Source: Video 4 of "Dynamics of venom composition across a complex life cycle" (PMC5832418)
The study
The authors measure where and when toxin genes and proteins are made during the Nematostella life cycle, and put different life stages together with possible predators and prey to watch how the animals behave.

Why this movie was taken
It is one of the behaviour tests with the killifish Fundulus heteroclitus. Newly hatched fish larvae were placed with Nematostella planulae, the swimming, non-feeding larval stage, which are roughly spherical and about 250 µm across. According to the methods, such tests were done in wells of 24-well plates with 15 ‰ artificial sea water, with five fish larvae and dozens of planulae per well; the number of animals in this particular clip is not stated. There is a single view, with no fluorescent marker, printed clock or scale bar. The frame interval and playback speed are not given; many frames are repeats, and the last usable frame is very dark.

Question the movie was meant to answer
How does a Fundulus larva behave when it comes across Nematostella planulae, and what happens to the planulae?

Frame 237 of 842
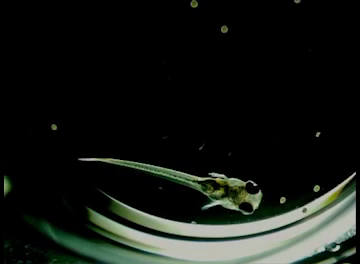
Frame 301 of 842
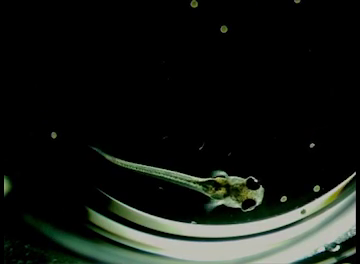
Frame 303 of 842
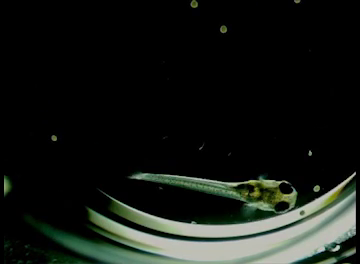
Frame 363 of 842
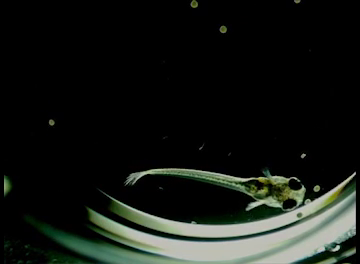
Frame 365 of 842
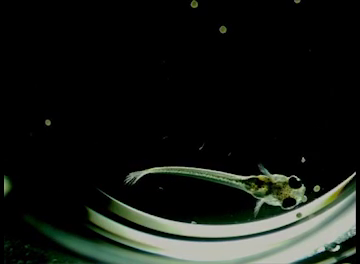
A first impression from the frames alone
Planulae that loop or curve seem to turn the same way, counterclockwise as displayed. Seen by eye on the contact sheets: the first target makes a small closed counterclockwise loop before it is touched (237-301). The planula behind the tail loops the same way (365-495). The planula crossing behind the tail bends the same way (530-633). Both wall planulae after the cut circle the same way, one for nearly two loops (701-833), and the second target curves left, then down, then outward (709-754). The notes used loops only as evidence of cilia and did not mention a shared handedness. Neighbours stay almost still, so a single rotating current would not easily explain body-width loops at separate places. Inference: a fixed ciliary beat chirality, with rotation about the body axis near the floor or surface, biases the path. Established knowledge: ciliated larvae often swim in helices, and a chiral swimmer near a surface can circle in one sense. Limits: few animals, sparse sampling that can alias small loops, unknown viewing side and possible image mirroring.

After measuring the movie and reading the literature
Sea anemone larvae circle, mostly one way
Sea anemone larvae often swim in small circles, more often counterclockwise than clockwise on screen in the two movies checked, but several go clockwise and the lean could be chance.

A Nematostella planula is covered with cilia, and most ciliated larvae swim in a helix (PMC7017327). The first reader thought that the looping planulae in this fish movie all turn counterclockwise. I tracked them.

First, what could not be tested: there are no beads, no full-rate video, and no record of viewing side or of each animal's height. Cause and true handedness are therefore out of reach. The test that could be run, the sense of turning in a second movie, came out mixed.

The movie plays as bursts with missing time, so I trusted turning only inside bursts. The tight circles are real. The first target circles before the fish touches it, on a radius of 2.9 px, smaller than its body, with 17 of 17 steps counterclockwise. The right wall planula does so before the cut (32 of 32) and after it (31 of 31), on nearly the same centre, so I count one animal. The left wall planula gives 34 of 34, though only one of its five pieces is significant by a stricter fit, and the tail planula leans the same way.

Against the rule, a planula in front of the snout goes clockwise, 24 of 24 steps, with the fish perhaps close enough to pull on it. It may even be the left wall planula before the cut. The planula crossing behind the tail is counterclockwise only when joined across splices, and another alternates. So 4 of 5 looping animals are counterclockwise. Small particles also drift, and the still neighbours may be settled, so flow is not fully excluded.

Video 1 has planulae with brine shrimp and no fish. Circles, cycloids and waves appear together, as tilted helices would (inference). Fourteen tracks passed a 270-degree threshold chosen after seeing them: 11 counterclockwise, p=0.057. Dropping three wavy tracks leaves 9 to 2. My size filter had removed another clockwise track; restoring it gives 9 to 3, p about 0.15, and merging two tracks that are probably one animal gives 8 to 3. With Video 4 that makes 12 to 4, p about 0.08.

Self-propelled ciliary circling is very likely, though cilia were not seen. A partial handedness in these animals is possible, about one in three. A universal sense, as displayed, is excluded.

The source paper does not describe planula paths in the text, figures and form I read. The nearest work, PMC13499137, already tracks these larvae and scores a 'swirl' mode; I found no left or right sign there. Circling is known; only an insecure lean would be new. Many isolated larvae, filmed at full rate at floor and surface from a known side, would settle it.

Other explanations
1. No handedness bias: each planula circles either way from its own asymmetry or tilt, and the CCW excess is chance plus recounted animals. FOR: 12:4 overall, p about 0.08; 8:3 in Video 1, p about 0.23; CW circlers persist for one to two or more loops. AGAINST: both movies lean the same way. About 60%, the leading reading of the sense (as opposed to the circling).
2. Fish-driven or other flow. FOR: the CW path in Video 4 runs near the snout; small particles drift. AGAINST: loops smaller than or about the body size at separate places and loops without fish, though with swimming Artemia. About 7% for the circling as a whole; more likely for the CW path in Video 4.
3. Aliasing or editing. FOR: burst playback; it does explain the planula crossing behind the tail. AGAINST: small, one-signed steps within bursts. About 2% for the tight circlers.
4. Circling about a mucus or sticky anchor. FOR: the right wall planula keeps nearly the same centre across the cut. AGAINST: radii and centres shift in other circlers. Not excluded for single animals.

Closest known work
PMC13499137 (opened by searched passages), the nearest: Nematostella larvae tracked at 48-120 hpf, with a locally confined 'swirl' mode (23% at 72 hpf, 22% at 96 hpf), larvae that can swim confined in circles, and helical swimming called stereotyped across marine species. SAME: species, stage, circling. LEFT AS NEW: only the sign of turning, and that is not secure; the searched passages gave no handedness.
PMC7017327 (opened by searched passages): ciliary torque gives 'the helical swimming trajectory characteristic of most larvae'. Explains the kind; no Nematostella handedness in the passages shown.
PMC11019245 (opened by searched passages): Nematostella larval responses to light; no path handedness found.
PMC8531007 and PMC8187229 (search openings only): right-handed helix in Tetrahymena; simulated helical multiciliated swimmers.

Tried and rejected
Tracking by LoG after percentile background was swamped by fish detections. The seeded tracker jumped between objects for some seeds (A_wall3, A_cross and late A_tail; not used). Isolated-component tracking was used instead. Summed turn by resampling was unstable for slow animals, so circle-phase counts and noise-resampled fits were used. Small white particles (area 17-20 px) were left out as likely debris. Video 1 wavy tracks #4, #5, #7 passed the threshold but were dropped as loopers; track #18 (CW) failed the size filter and is now counted. Video 3 has no free planulae.

